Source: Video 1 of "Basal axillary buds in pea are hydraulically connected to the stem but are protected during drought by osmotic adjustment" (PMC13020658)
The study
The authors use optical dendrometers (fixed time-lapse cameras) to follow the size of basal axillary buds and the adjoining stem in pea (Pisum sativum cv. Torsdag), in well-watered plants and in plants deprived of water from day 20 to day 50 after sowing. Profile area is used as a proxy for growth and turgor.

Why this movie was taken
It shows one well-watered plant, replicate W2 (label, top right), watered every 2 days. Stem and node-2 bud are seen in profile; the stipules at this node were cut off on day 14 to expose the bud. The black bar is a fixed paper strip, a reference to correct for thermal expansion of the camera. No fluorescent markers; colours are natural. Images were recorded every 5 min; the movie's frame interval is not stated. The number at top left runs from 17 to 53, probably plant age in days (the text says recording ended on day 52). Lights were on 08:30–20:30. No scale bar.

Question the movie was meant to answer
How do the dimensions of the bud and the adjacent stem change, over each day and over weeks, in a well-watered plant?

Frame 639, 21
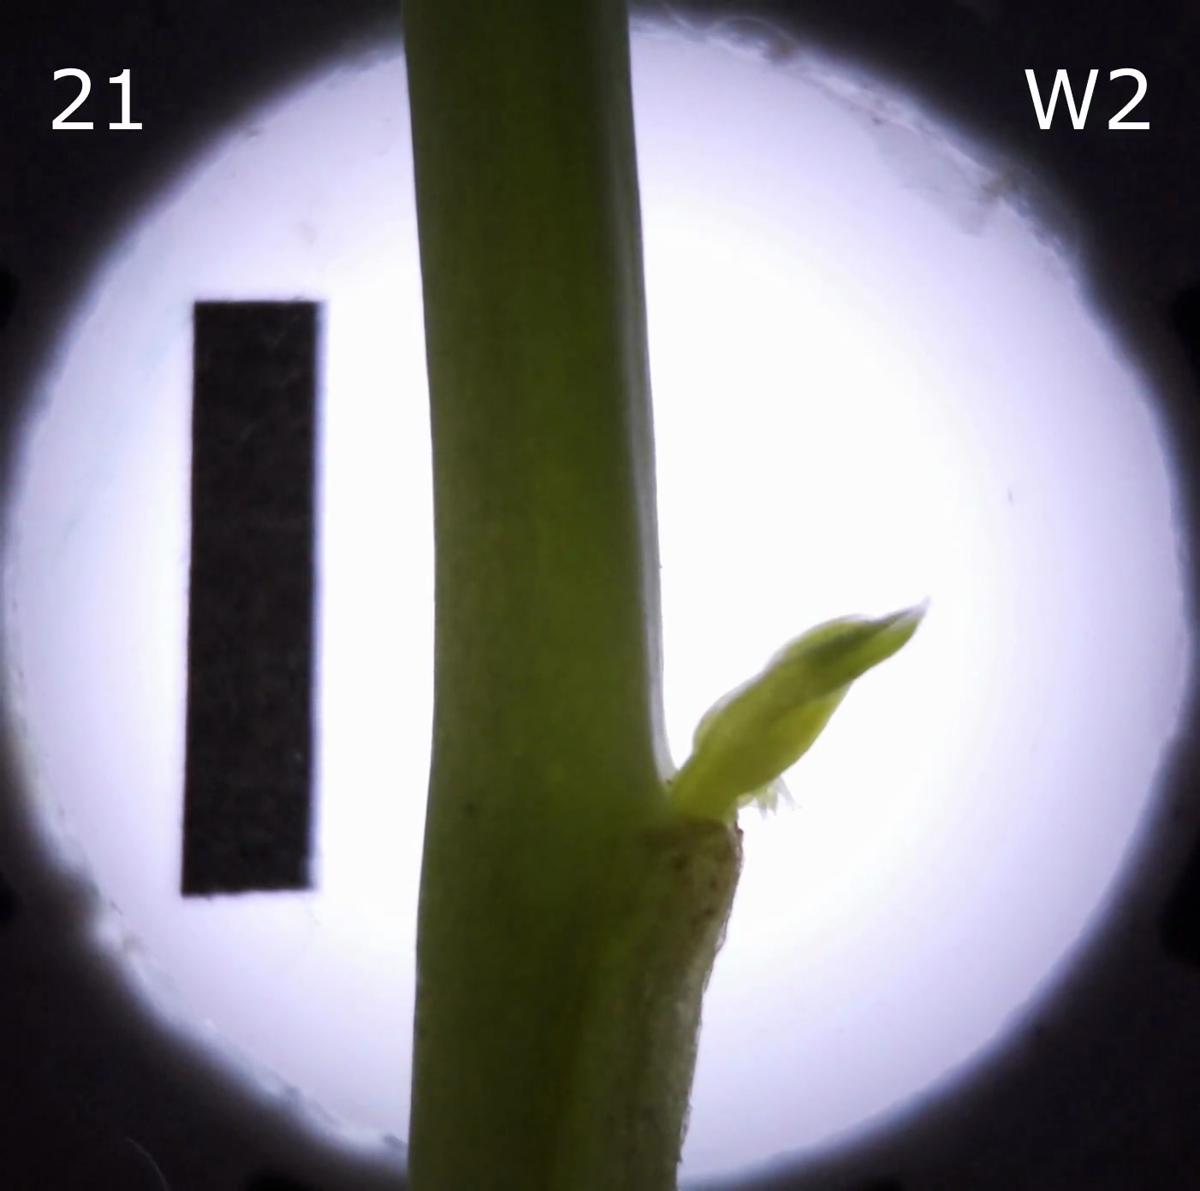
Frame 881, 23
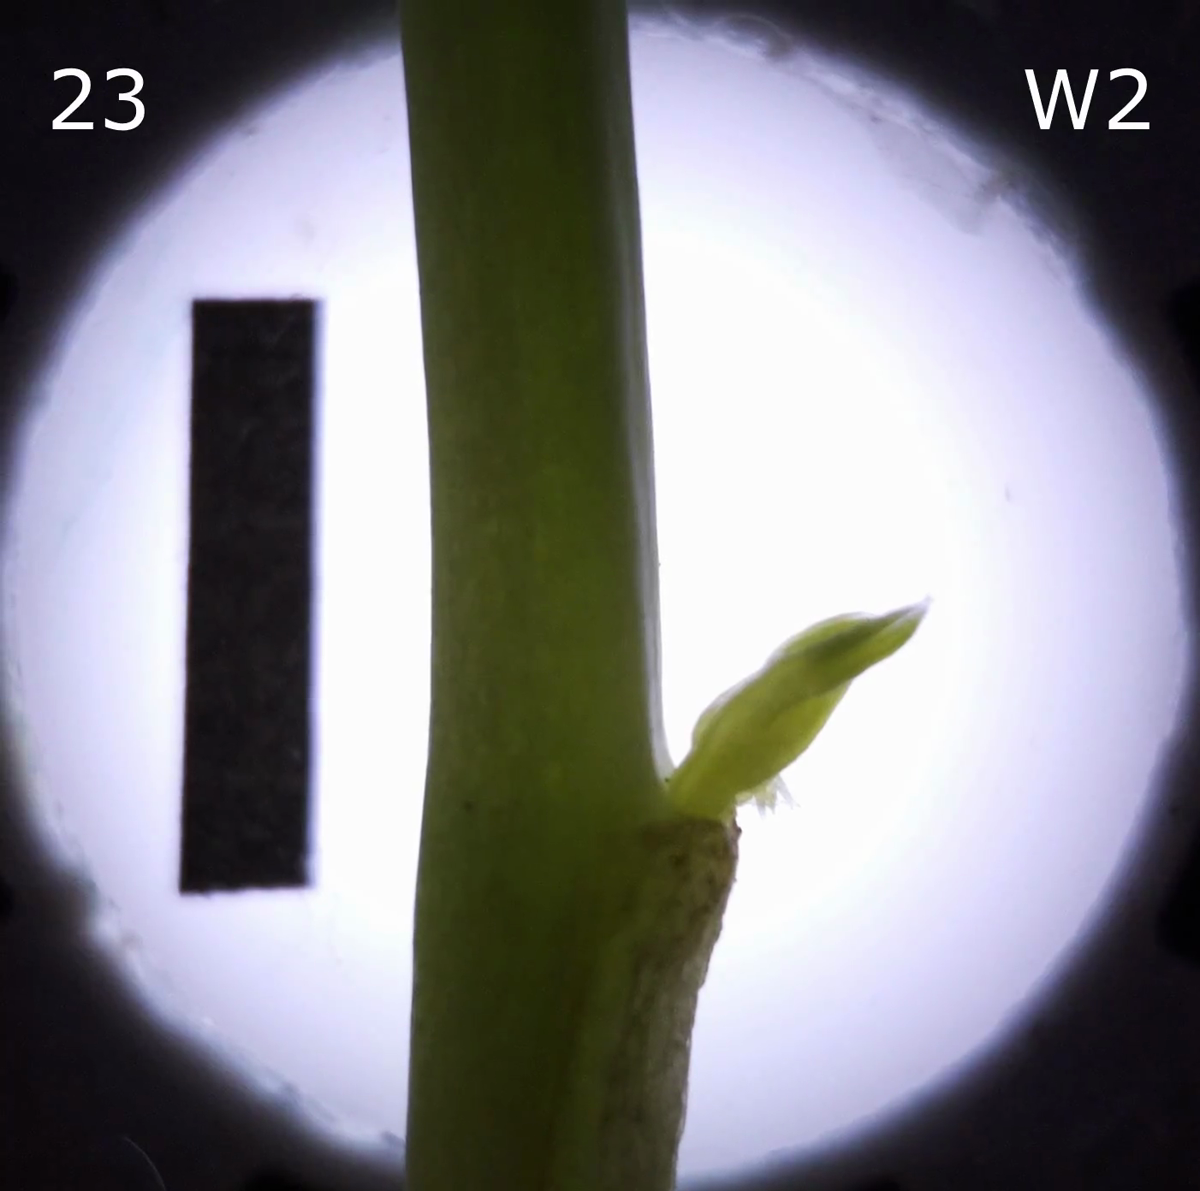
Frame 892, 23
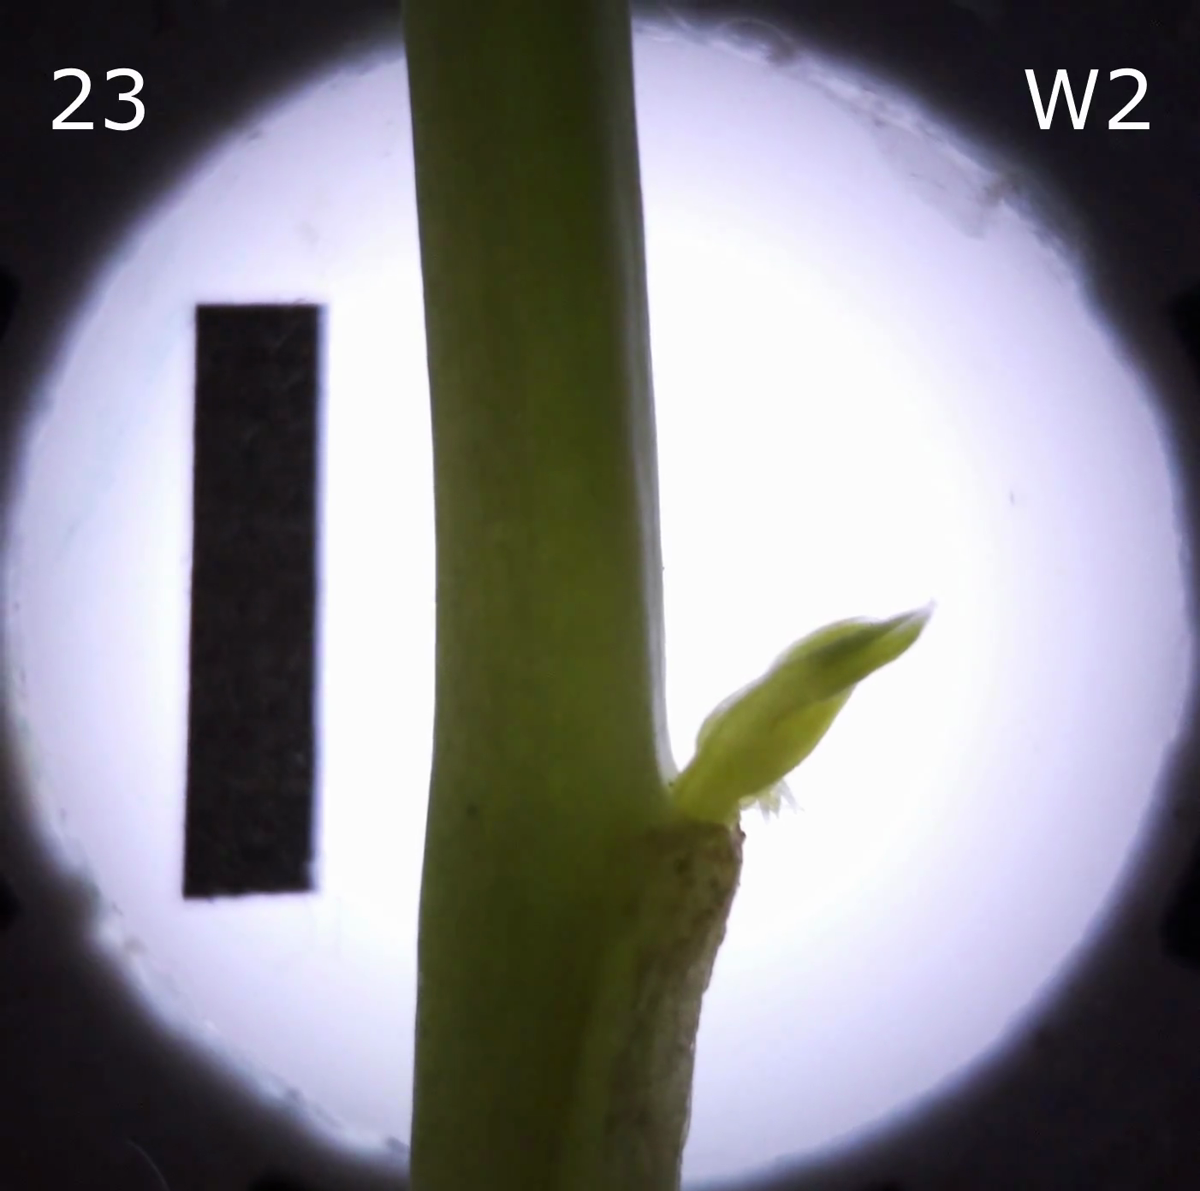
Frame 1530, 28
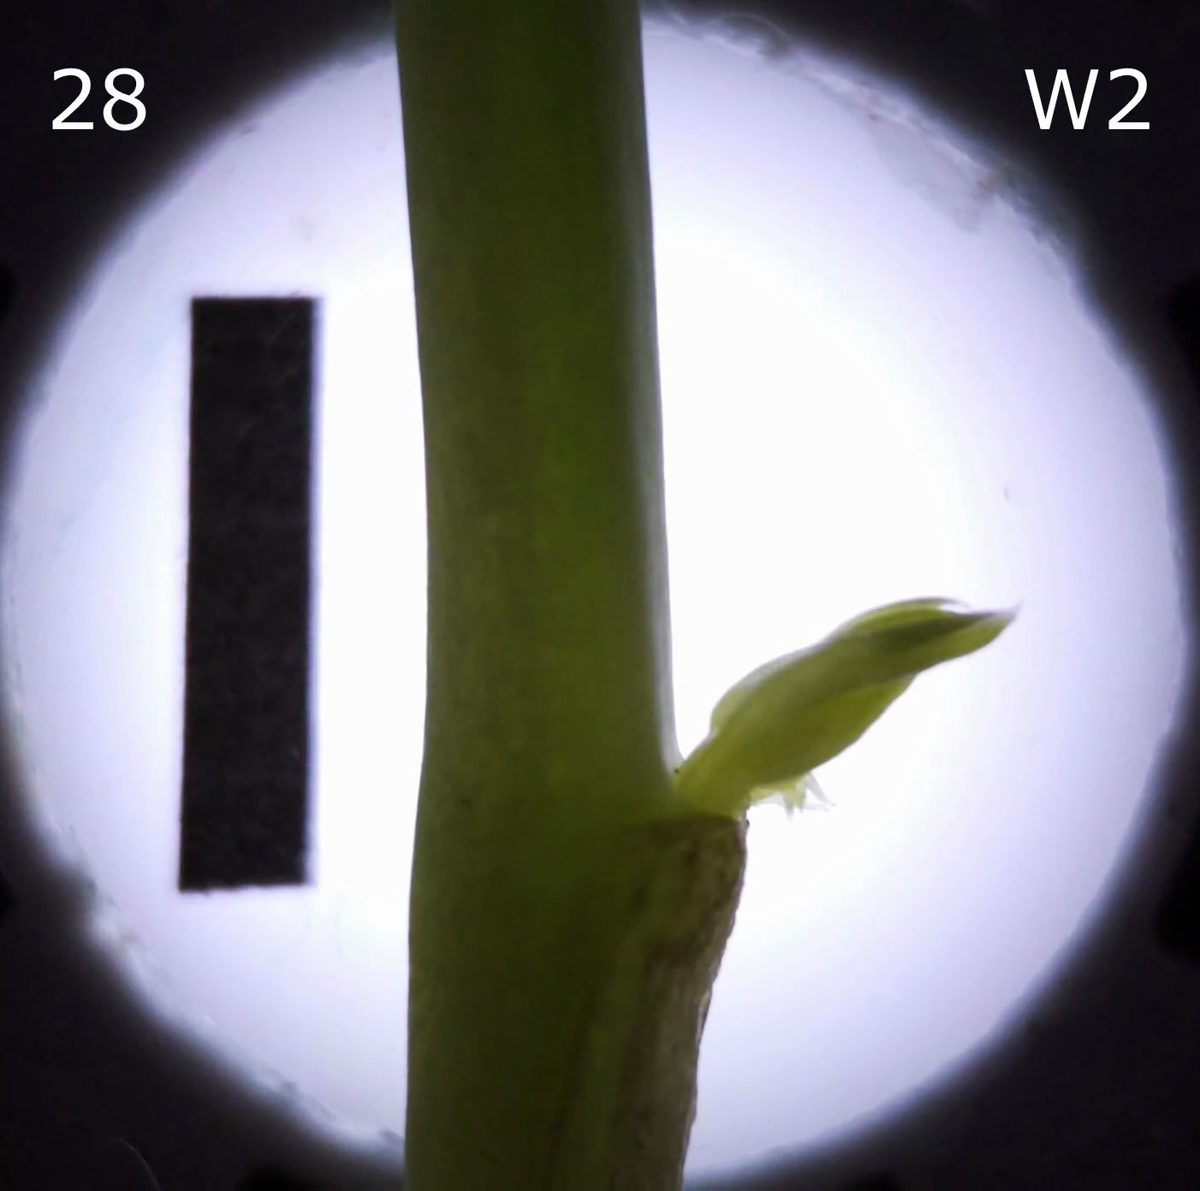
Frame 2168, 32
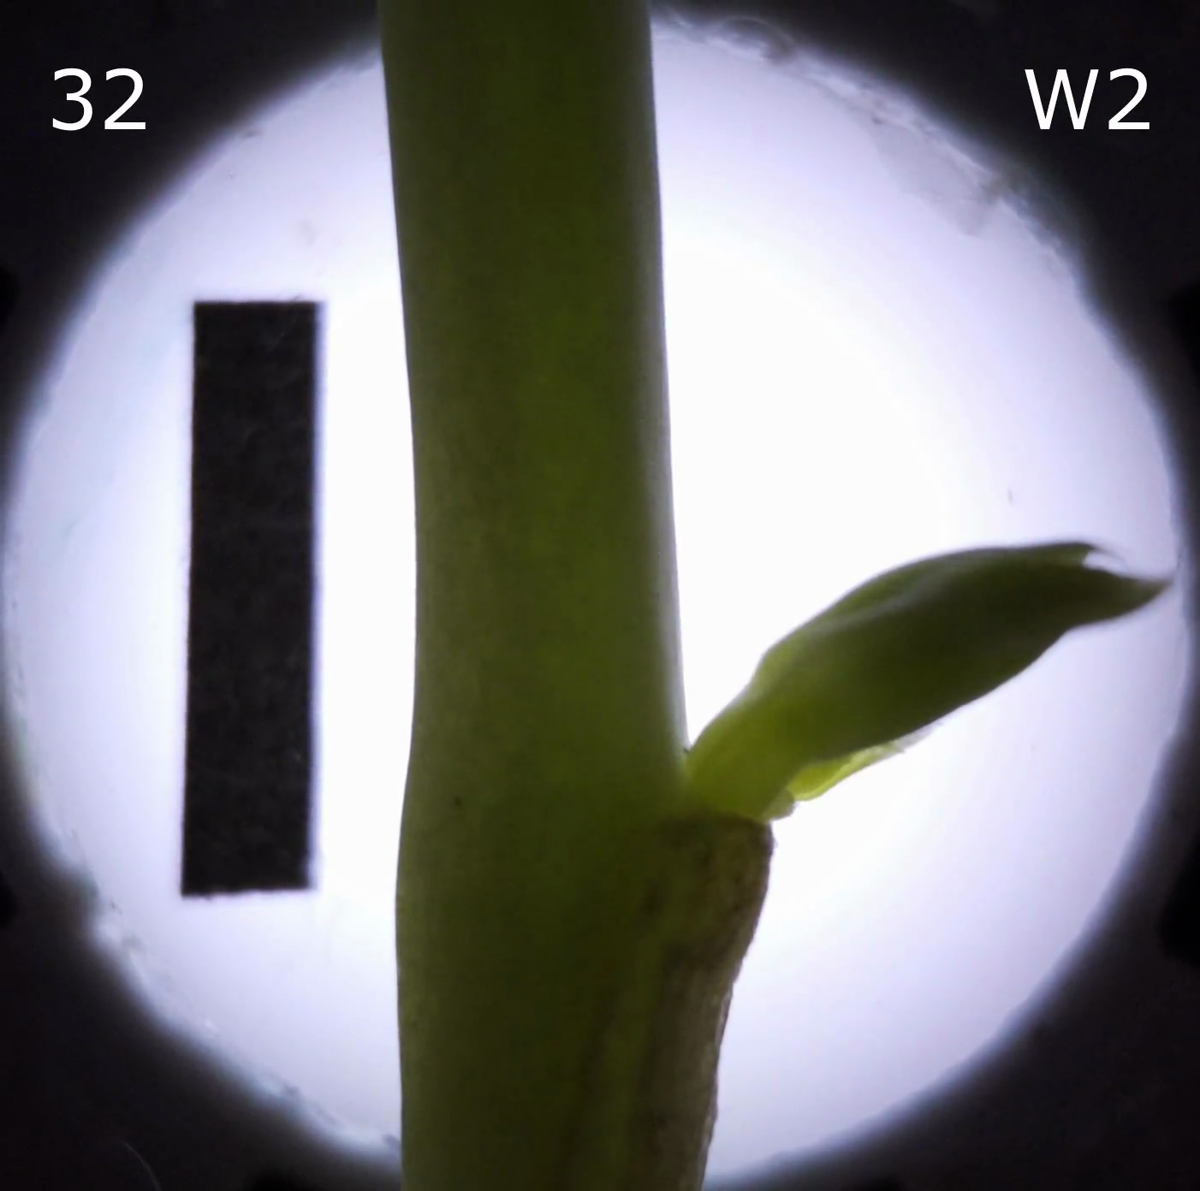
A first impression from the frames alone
Lengthening is concentrated in the last light hours and first dark hours. Seen (notes): about two thirds of lengthening between days 18 and 27 falls around lights-off, and the fastest later step runs from late on day 29 into day 30. Known: falling transpiration relaxes xylem tension, and clock and sugar rhythms also gate growth. Inference: the bud may sit close to its turgor threshold even in a watered plant, so that plant water status sets the time of day at which it can grow.

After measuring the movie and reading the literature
Pea buds grow in afternoon-to-evening bursts
In five of the six pea plants examined, the small basal bud grew in bursts on certain days, mostly faster in the afternoon and early evening than late at night or in early morning; what sets that timing was not tested.

What sets the hour was not tested: nobody varied temperature, humidity, light or watering here, and none was recorded with the movie. What follows separates what is seen from what is inferred.

Seen. In W2, days 18-28, 73% of bud lengthening fell between 14 and 22 h, 79% after strip correction, against 33% when hours are shuffled (p = 0.0003, one plant, window chosen after the fact). The first reader saw a real bias, but placed it too late: 74% came between noon and 20:30 and 14% between 20:30 and midnight (my clock may be up to an hour early). Nor is it nightly. The bud barely moves on days 18, 19, 21 and 22 and jumps on days 20, 23, 24, 27 and 29.

Bursts occur in 5 of 6 plants examined; W5 shows only reversible swelling. On 20 selected burst days, with the reversible cycle subtracted, the rate is lowest in the morning, peaks at 17-20.5 h, roughly halves after lights-off and falls further through the night. Counting all 40 plant-days with more than 4% gain after the initial surge, 33 were over half complete by 20.5 h, but even growth would give about 55% by then. Days 31 and 33 run the other way in W1, W2 and W3: most of their gain came after dusk. In W2 the bias also weakens once outgrowth is sustained.

Inferred. The night decline is hard to square with relief of xylem tension as the only timer, since water status should be best late at night, and many evenings pass without growth. Tree stems, explained by turgor limits, peak at 01:00-06:00 (PMC8457160). Yet the evidence cuts both ways. W2's stem gains fall in the same window (97% in 14-22 h), mornings are slow although already warm, and the paper's pressure differential of at least 0.92 MPa is a predawn value. Carbohydrate, warmth, clock and water cannot be told apart; I lean modestly to the first two.

Shared dates are suggestive only: day 24 in 4 of 6 plants, ranks agreeing on days 18-26 (p = 0.002) but not days 27-30 (p = 0.16), W5 excluded and trend not removed. The label-17 surge is probably the excision response.

The paper plots the traces (Fig. 1b) and calls growth 'sporadic'; in the parts I read it does not analyse its hour. Figs 2 and 4 and the supplementary images stayed unopened. New, modestly, is the timing of bursts. The test is to hold temperature constant across lights-off and, separately, to raise humidity at midday.

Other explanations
(1) Turgor gating by plant water status, the first reader's reading (~30%). For: 97% of W2's stem gain on days 18-28 falls in the same 14-22 h window, 42% of it at 18-20 h; stems and quiet buds re-swell in the afternoon; growth is low in the morning when tissues contract; days 31 and 33 were post-dusk. Against: growth slows through the night when the plant should be best hydrated; many evenings bring almost no net growth (W1 days 18-26); the paper gives a bud-xylem differential of at least 0.92 MPa, but predawn, so it does not exclude a daytime limit. D1's bursts came after water was stopped, but on day 24 its soil need not have been dry.
(2) Circadian gating (~15% alone): not separable without constant conditions.
(3) Handling or watering: could set the day. For: brightness spikes in W2 on the mornings of days 20, 23, 24, 25, with bursts on 20, 23 and 24. Against: the spike in W1 on day 20 had no burst; D1 burst on day 24 after its last scheduled watering. Weather or bench rotation untested.
(4) Elastic swelling read as growth: real and inflates dusk shares; bursts survive its subtraction.
(5) Camera or thermal artefact: rejected.
(6) Stipule-excision response: probable for the surge at label 17 (W1-W3) and 17-18 (W4); those were excluded.

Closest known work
PMC13020658 (opened, source): same recordings, sporadic bursts, bud-stem oscillation. Left as new: the hour of the bursts and their shared dates. PMC8457160, Why trees grow at night (opened in passages), is the nearest other paper: diel growth separated from shrinkage, with a turgor-threshold/VPD explanation; tree stems peak at 01:00-06:00, while these pea buds are faster before lights-off and slow late at night. Organ and species differ, so it is a contrast and does not test the cause. Not opened: PMC9370364 sunflower hypocotyl (abstract; peaks near midday and 1-2 h after dusk), PMC6849533, PMC10231355 and PMC4986866 (sugar and bud outgrowth). Titles and openings returned in checks showed no hour-by-hour record of axillary-bud growth; the search is limited to open papers.

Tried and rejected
Segmentation returned nothing in a check and failed on an import; rerun in 19 and 20. Growth shares in W5 and D1 and in W1 days 18-28 are meaningless or inflated because net growth is small or negative; a quiet-day baseline was used instead. Burst and quiet days were picked by eye from daily gains, and the list stopped at day 30, which left out the contrary days 31 and 33; they are counted now. Measurements against my reading: W3 area share in 14-22 h is only 40% on days 17-24 and 49% on days 24-32; W4 length share is 50% on days 18-28, with the label-18 surge in it; W2 weakens to 47% after day 28. A 3-day rhythm in W2 was not seen in other plants. Thermal drift rejected. Traces after the buds leave the frame were not used for conclusions.

